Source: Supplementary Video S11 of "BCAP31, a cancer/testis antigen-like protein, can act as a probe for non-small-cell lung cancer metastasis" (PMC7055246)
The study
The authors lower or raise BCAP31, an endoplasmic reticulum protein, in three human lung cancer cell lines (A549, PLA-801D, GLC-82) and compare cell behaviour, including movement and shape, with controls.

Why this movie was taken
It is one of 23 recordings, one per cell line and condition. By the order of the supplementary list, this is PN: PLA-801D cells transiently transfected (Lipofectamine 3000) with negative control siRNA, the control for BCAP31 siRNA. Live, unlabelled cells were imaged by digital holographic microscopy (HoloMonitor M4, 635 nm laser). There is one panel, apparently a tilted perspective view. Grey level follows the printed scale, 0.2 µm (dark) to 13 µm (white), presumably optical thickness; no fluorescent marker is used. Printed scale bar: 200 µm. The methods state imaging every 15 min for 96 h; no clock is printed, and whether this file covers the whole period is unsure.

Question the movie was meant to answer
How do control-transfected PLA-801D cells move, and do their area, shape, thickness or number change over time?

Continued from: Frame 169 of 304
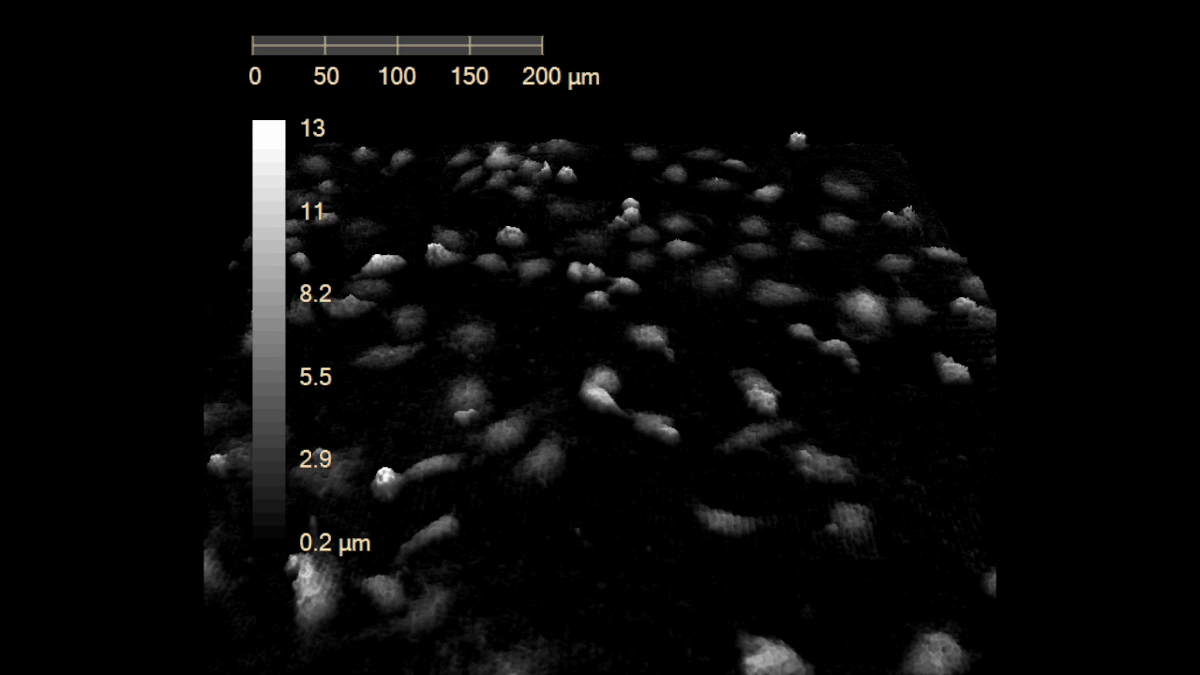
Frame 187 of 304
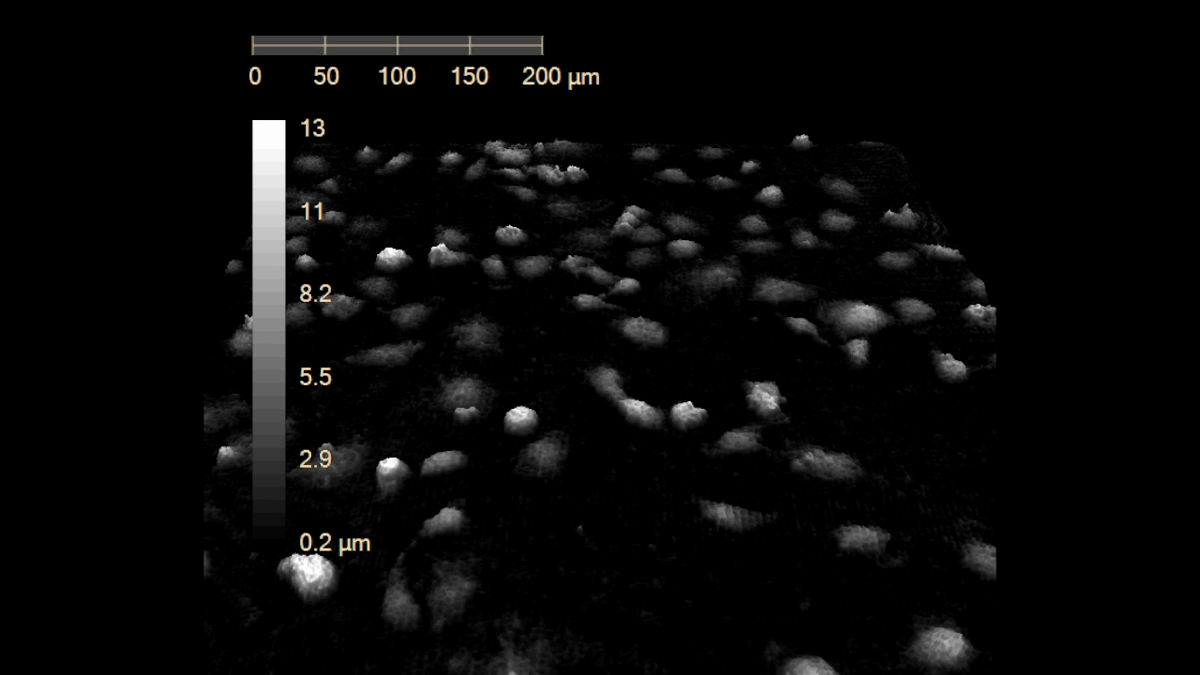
The PLA-801D cells show renewed rounding while recent daughters keep spreading and separating. Left of the central pair, a thin spread cell first narrows into a thicker spindle, then becomes a compact ball. The tall mass nearest the viewer at left and an elongated cell farther back also round up. Mitotic entry, with adhesion loss and rising cortical tension, is likely for the first, but none has cleaved, so detachment or stress remains possible.

At the centre, the tapered cell shifts its bulk along its process and leaves only a thin contact with its old partner, consistent with crawling; the neighbour it approached contracts into a knob. The former crawler's daughters draw their strand into a thin arc, then a narrow gap opens in it, though each cell still points a process at the other, so abscission has probably just occurred or the bridge has become too thin to resolve. The four-lobed cluster keeps flattening into elongated cells, and the bright knob parts from its thin partner.

Among the left-hand daughters, a long, fine process now runs from the farther cell to the nearer, spread one, either a persisting tether or renewed contact.

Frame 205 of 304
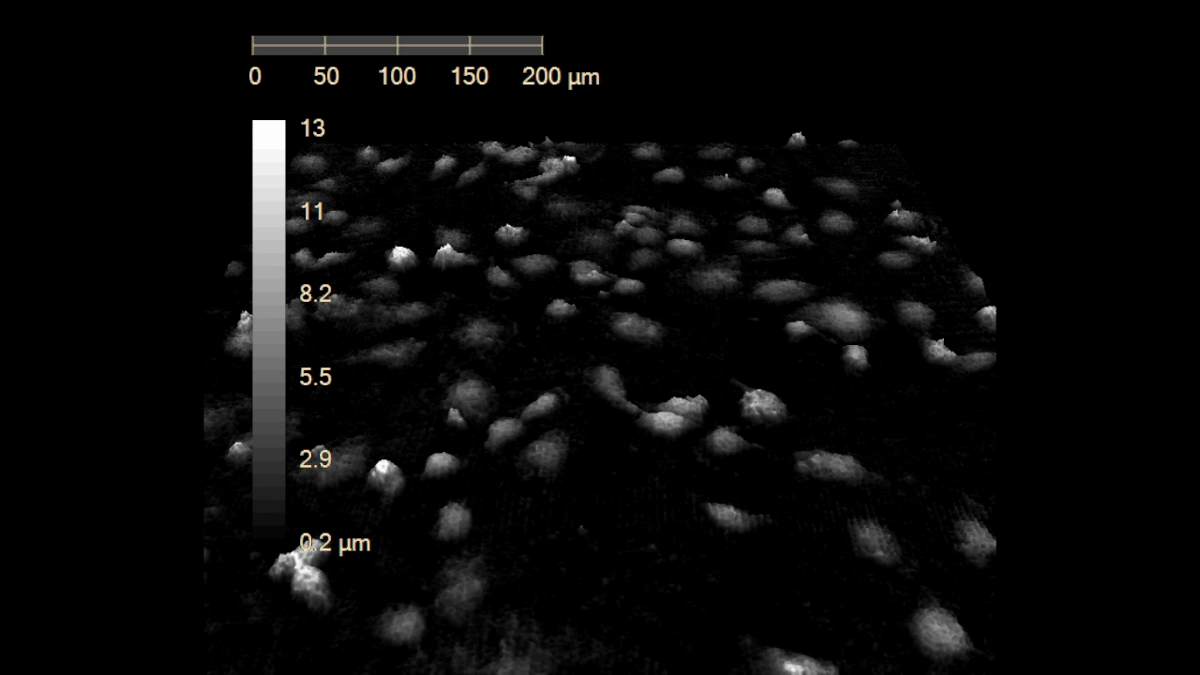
Mitosis is confirmed in the PLA-801D cell that had rounded up left of the central pair. Its smooth ball cleaves into two compact lobes, which soon lengthen and dim as they spread apart, still touching end to end. Cortical tension is probably falling while new adhesions pull the daughters outward. The tall mass nearest the viewer at left becomes branched and lobed; irregular cleavage, blebbing or overlapping cells could each explain this. The bright round cell farther back on the left still has not split, so mitotic entry remains unproven there.

Elsewhere, cells exchange contacts. The left-hand daughters lose their fine process early and become compact, so they now look separate. In the former four-lobed cluster, one cell withdraws its process and moves away from its neighbours, while another shortens its arched link. At the centre, the crawling cell meets the knob-like neighbour and the two come to lie side by side, yet a thin neck still reaches its old partner, as if its rear has not released.

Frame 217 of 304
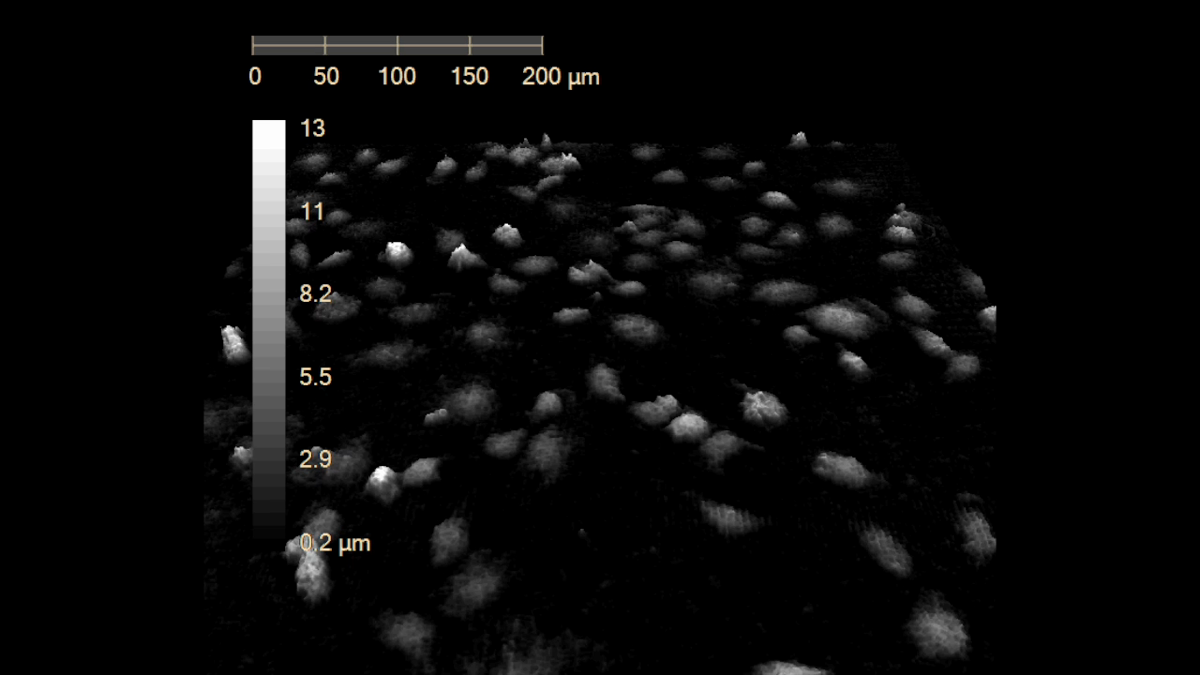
The PLA-801D cells spend this interval releasing old contacts and making new ones, with no clear new cleavage. At the centre, the thin neck breaks early and the old partner shortens into a compact dome, so the stretched attachment has finally let go. The smooth crawling cell and its knobbly neighbour then slide past each other until they touch end to end, leaving the neighbour on the side of the old partner. The most recent daughters, left of them, also separate: one stays compact while the other flattens, consistent with renewed adhesion and traction. On the right, the former crawler's daughters draw in the processes they had kept pointing at each other, leaving clear space between them.

A low dome near the bright cell at left, the thin partner that had parted from it, extends a thin process toward it, then moves its body into contact, a short crawling step. The branched mass nearest the viewer loosens into a thin spread cell, a small knob and a thick elongated body. Overlapping cells moving apart fits better than blebbing, though unequal division remains possible. The bright round cell farther back has outlasted the one that rounded alongside it and divided, so mitotic delay, weak attachment or stress now seem more likely there.

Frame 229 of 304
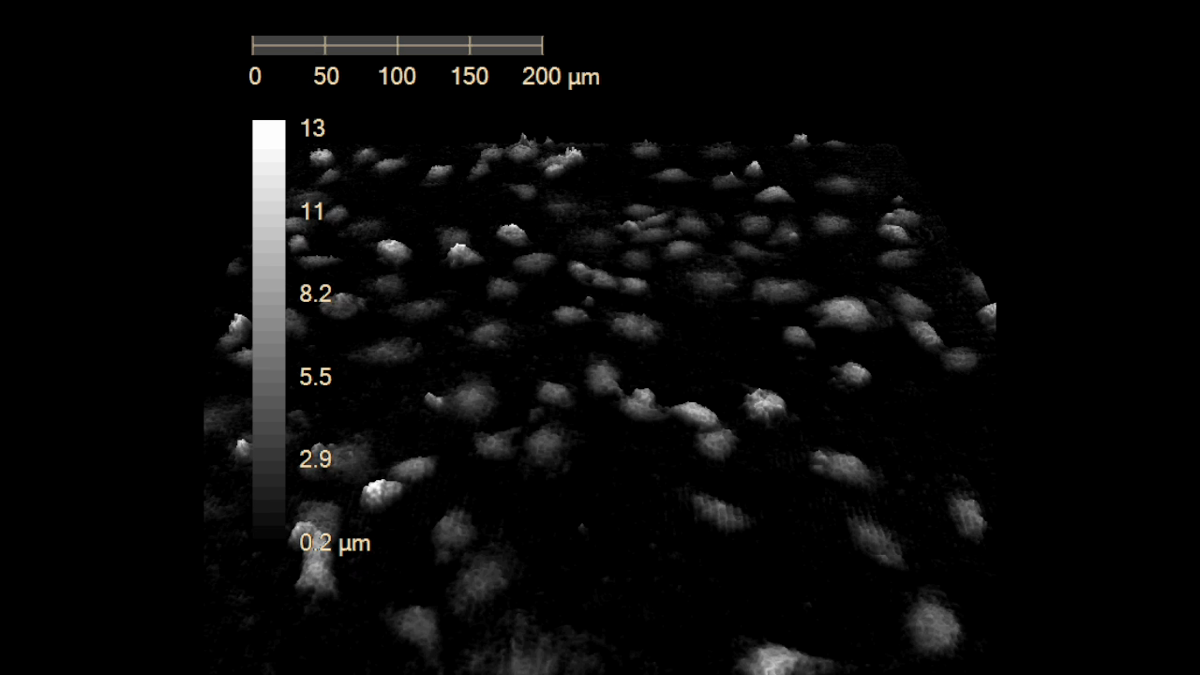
The PLA-801D cells keep trading short-lived contacts, and rounding relaxes in one cell without division. The bright round cell farther back on the left lowers and broadens but stays undivided, arguing against completed mitosis; falling cortical tension and renewed adhesion fit better, though an abandoned mitosis cannot be excluded.

At the centre, the end-to-end pair draws apart until only tapered ends meet. The knobbly neighbour moves on against the crawling cell's old partner, while the smooth crawling cell lengthens the other way, against a neighbour that has withdrawn its side process. The cells have therefore passed each other and exchanged partners, rather than one returning to a contact it had released. The recent daughters to their left are briefly linked again by a thin process, which is gone by the end. The bright left-hand cell flattens and lengthens beside its neighbour.

Farther back near the middle, a peaked mass becomes compact and then two-lobed. It already held two distinguishable bodies earlier, daughters from the four-lobed cluster, so they are turning from overlapped to end to end rather than cleaving. At the left edge, a tall cell gives way to two bodies; this could be a division, but a hidden neighbour emerging could look the same.

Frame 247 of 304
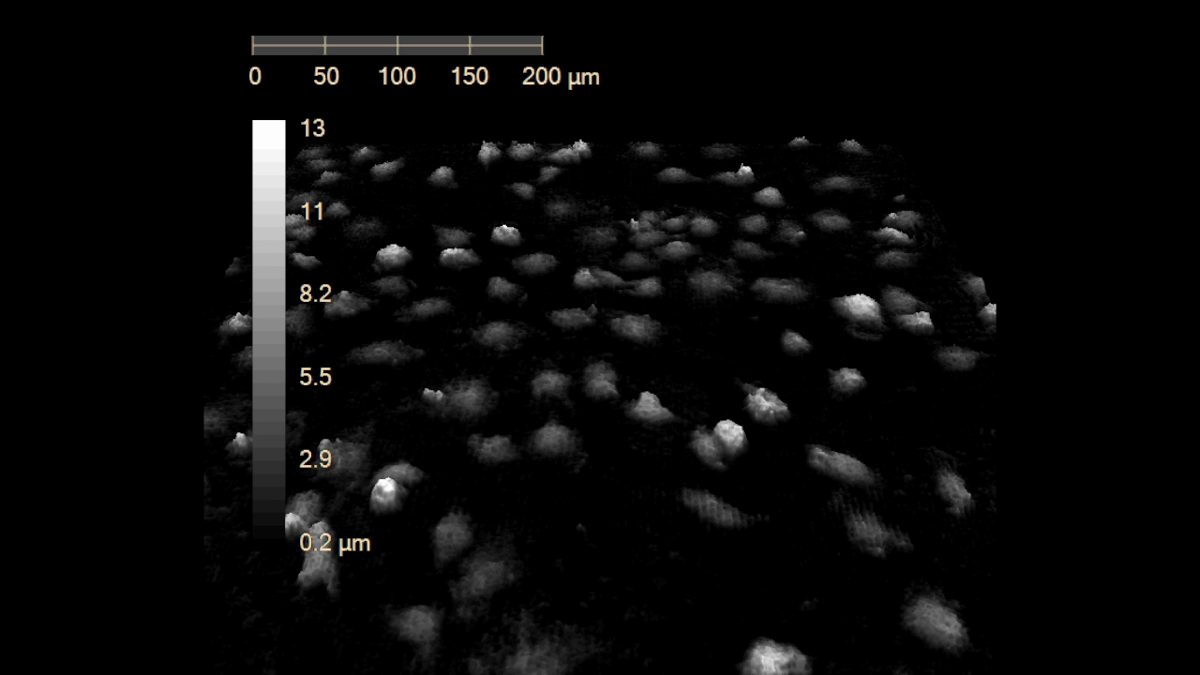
The PLA-801D cells contract and round up in several places, but none clearly cleaves. The crawling cell that had lengthened against its neighbour at the centre loses its last thin contact behind, shortens, grows tall, and ends as a compact ball beside or partly over that neighbour, which stays low. This appears to be the same cell that rounded and relaxed undivided earlier in the central pair. On the left, the bright cell also contracts early and becomes a ball, with its flat partner curving around its far side. Rising cortical tension with weakened adhesion probably drives both. Mitotic entry is plausible, but both cells have rounded and flattened before, so height alone does not predict division.

More gradually, the large dome on the right draws into a thicker, narrower body above a thin lower rim, perhaps lamella left as the body contracts, or a thin cell lying beneath. At the centre, the knobbly cell that had moved in beside the crawler's old partner parts from it late in the interval, supporting a transient contact rather than stable cohesion.

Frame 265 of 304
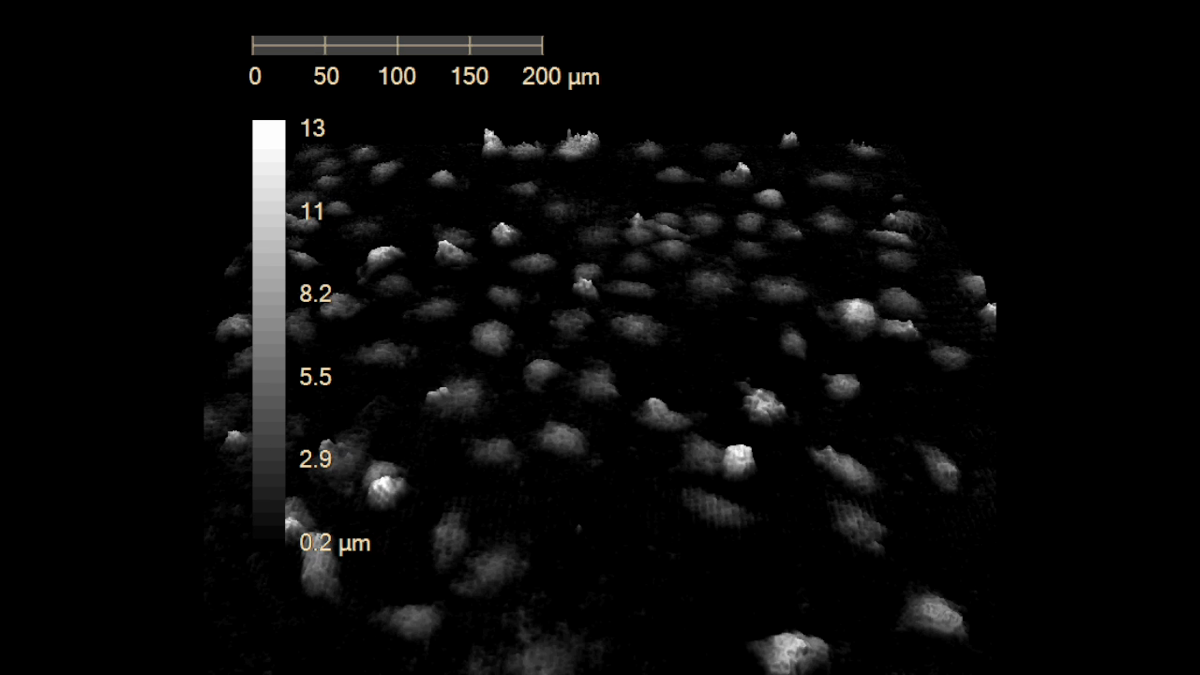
The PLA-801D cells round, relax and reshape without a clear new cleavage, so high contractility again does not lead straight to division. At the centre, the compact ball slides off its low neighbour and lies beside it; both briefly broaden in contact, then the neighbour flattens and the ball stands tall again. Still undivided, it may be in mitosis, but sustained cortical tension or weak adhesion fits as well.

The bright left-hand cell also loosens, lying lower and end to end with its partner, then ends compact in front of it. That reversal makes a simple mitotic entry less likely, and fluctuating contraction and adhesion more so.

The large right-hand dome gathers its bulk to one side while a broad thin skirt appears on the other: probably a spreading lamella, though an underlying flat cell remains possible. Farther back on the left, the long-undivided bright cell draws out a tapered end, suggesting renewed adhesion and polarity. Near the middle, a low linked chain breaks into a compact knob and a flat neighbour, probably as a process retracts.

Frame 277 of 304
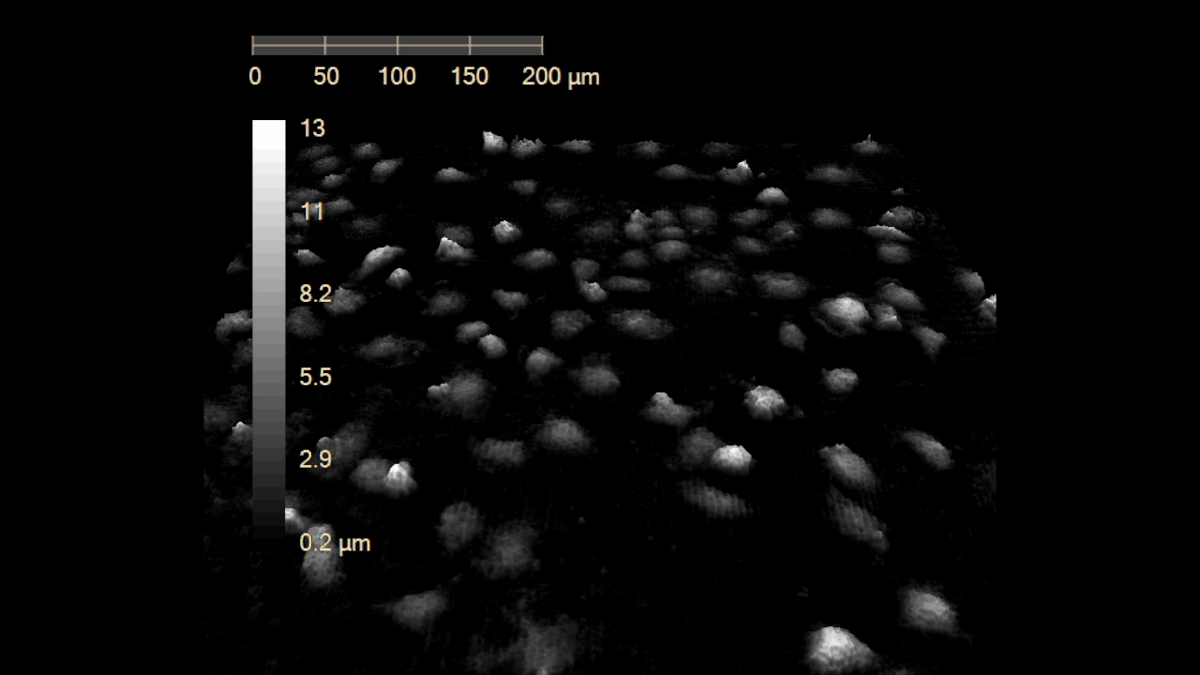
PLA-801D cells are still dividing this late in the recording. Behind and to the right of the bright left-hand pair, a single broad dome contracts into a thick, smooth ball, and in the next recorded image two compact, adjoining bodies lie in its place. That sequence fits mitotic rounding followed by cytokinesis. Both daughters already look dimmer than the ball, as expected when its mass is shared and respreading begins.

The central ball does the opposite: it lowers and broadens against its neighbour without cleaving, so relaxation of cortical tension now fits better than continued mitosis. The bright left-hand cell swings from in front of its partner to its side and stays undivided, while the partner broadens.

The large right-hand dome gains a thin margin around its thick centre, strengthening the case for lamellar spreading over a hidden cell beneath. In the foreground, a thick cell shifts sideways and becomes more compact, consistent with crawling and rear retraction. Farther back on the left, a dim cell contracts into a small, bright body; its fate is open.

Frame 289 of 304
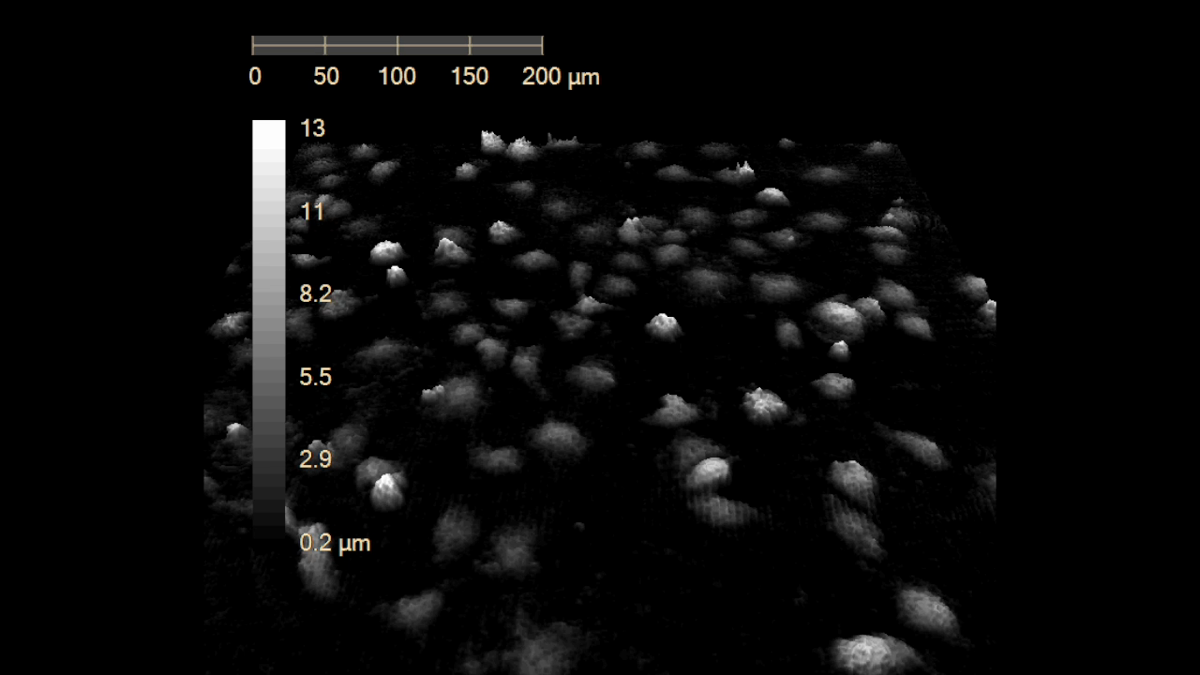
PLA-801D cells round up again at separate sites, but no new cleavage is clear. Behind the central group, a low, broad cell is still spread in the first recorded image of the interval and a bright, compact ball in the next. Farther back on the left, the cell that had stayed round without dividing and then drew out a tapered end pulls that end in and rounds up a second time. Rising cortical tension and adhesion loss probably drive both. Mitotic entry is plausible, but the left-hand cell's repeat shows that rounding here can be a reversible cycle of contraction and adhesion.

The undivided central ball becomes a tilted, dimmer oval and moves against the low cell nearer the viewer, trading contacts as it relaxes. The large right-hand dome redistributes its bulk: its curved rim merges with the body into a broader, more even dome, favouring a spreading lamella over a separate cell beneath, while a smaller neighbour presses against its far side. A small bright body appears early beside the dome and is still there at the end. With no parent division seen, it could be a settling, loosely attached or dying cell, or a fragment. The foreground cell at the near edge broadens and dims, consistent with respreading.

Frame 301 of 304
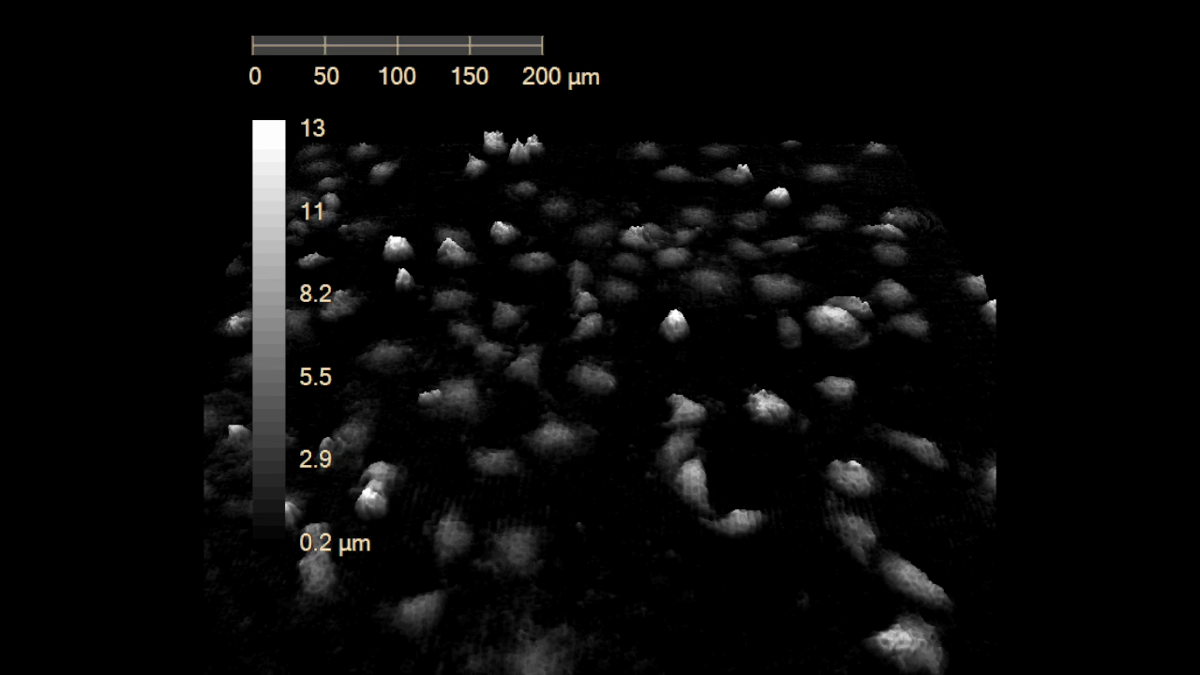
The PLA-801D cells mainly polarise and remake contacts, with no clear division. The central ball abandons rounding: it first turns upright and elongates, then tapers into a thin process that reaches the low cell nearer the viewer, which narrows and thickens. Renewed adhesion and protrusion probably drive this, arguing further against mitosis. In the foreground, another cell stretches toward its neighbour until their ends meet, then shortens as the link thins, another brief contact.

The newly rounded cell behind the central group stays compact and grows taller and smoother. Mitotic entry remains plausible, but it has not cleaved. In the bright left-hand pair, two stacked lobes appear late; division or the partner contracting behind the ball could explain them.

The small bright body beside the large dome is gone by the next recorded image. Detachment fits, though it could have flattened into the dome's thin near-side rim, which was already there and now brightens where the body lay. Meanwhile the smaller neighbour slides behind the dome's far side, so the thin band seen there is probably that cell rather than part of the dome.

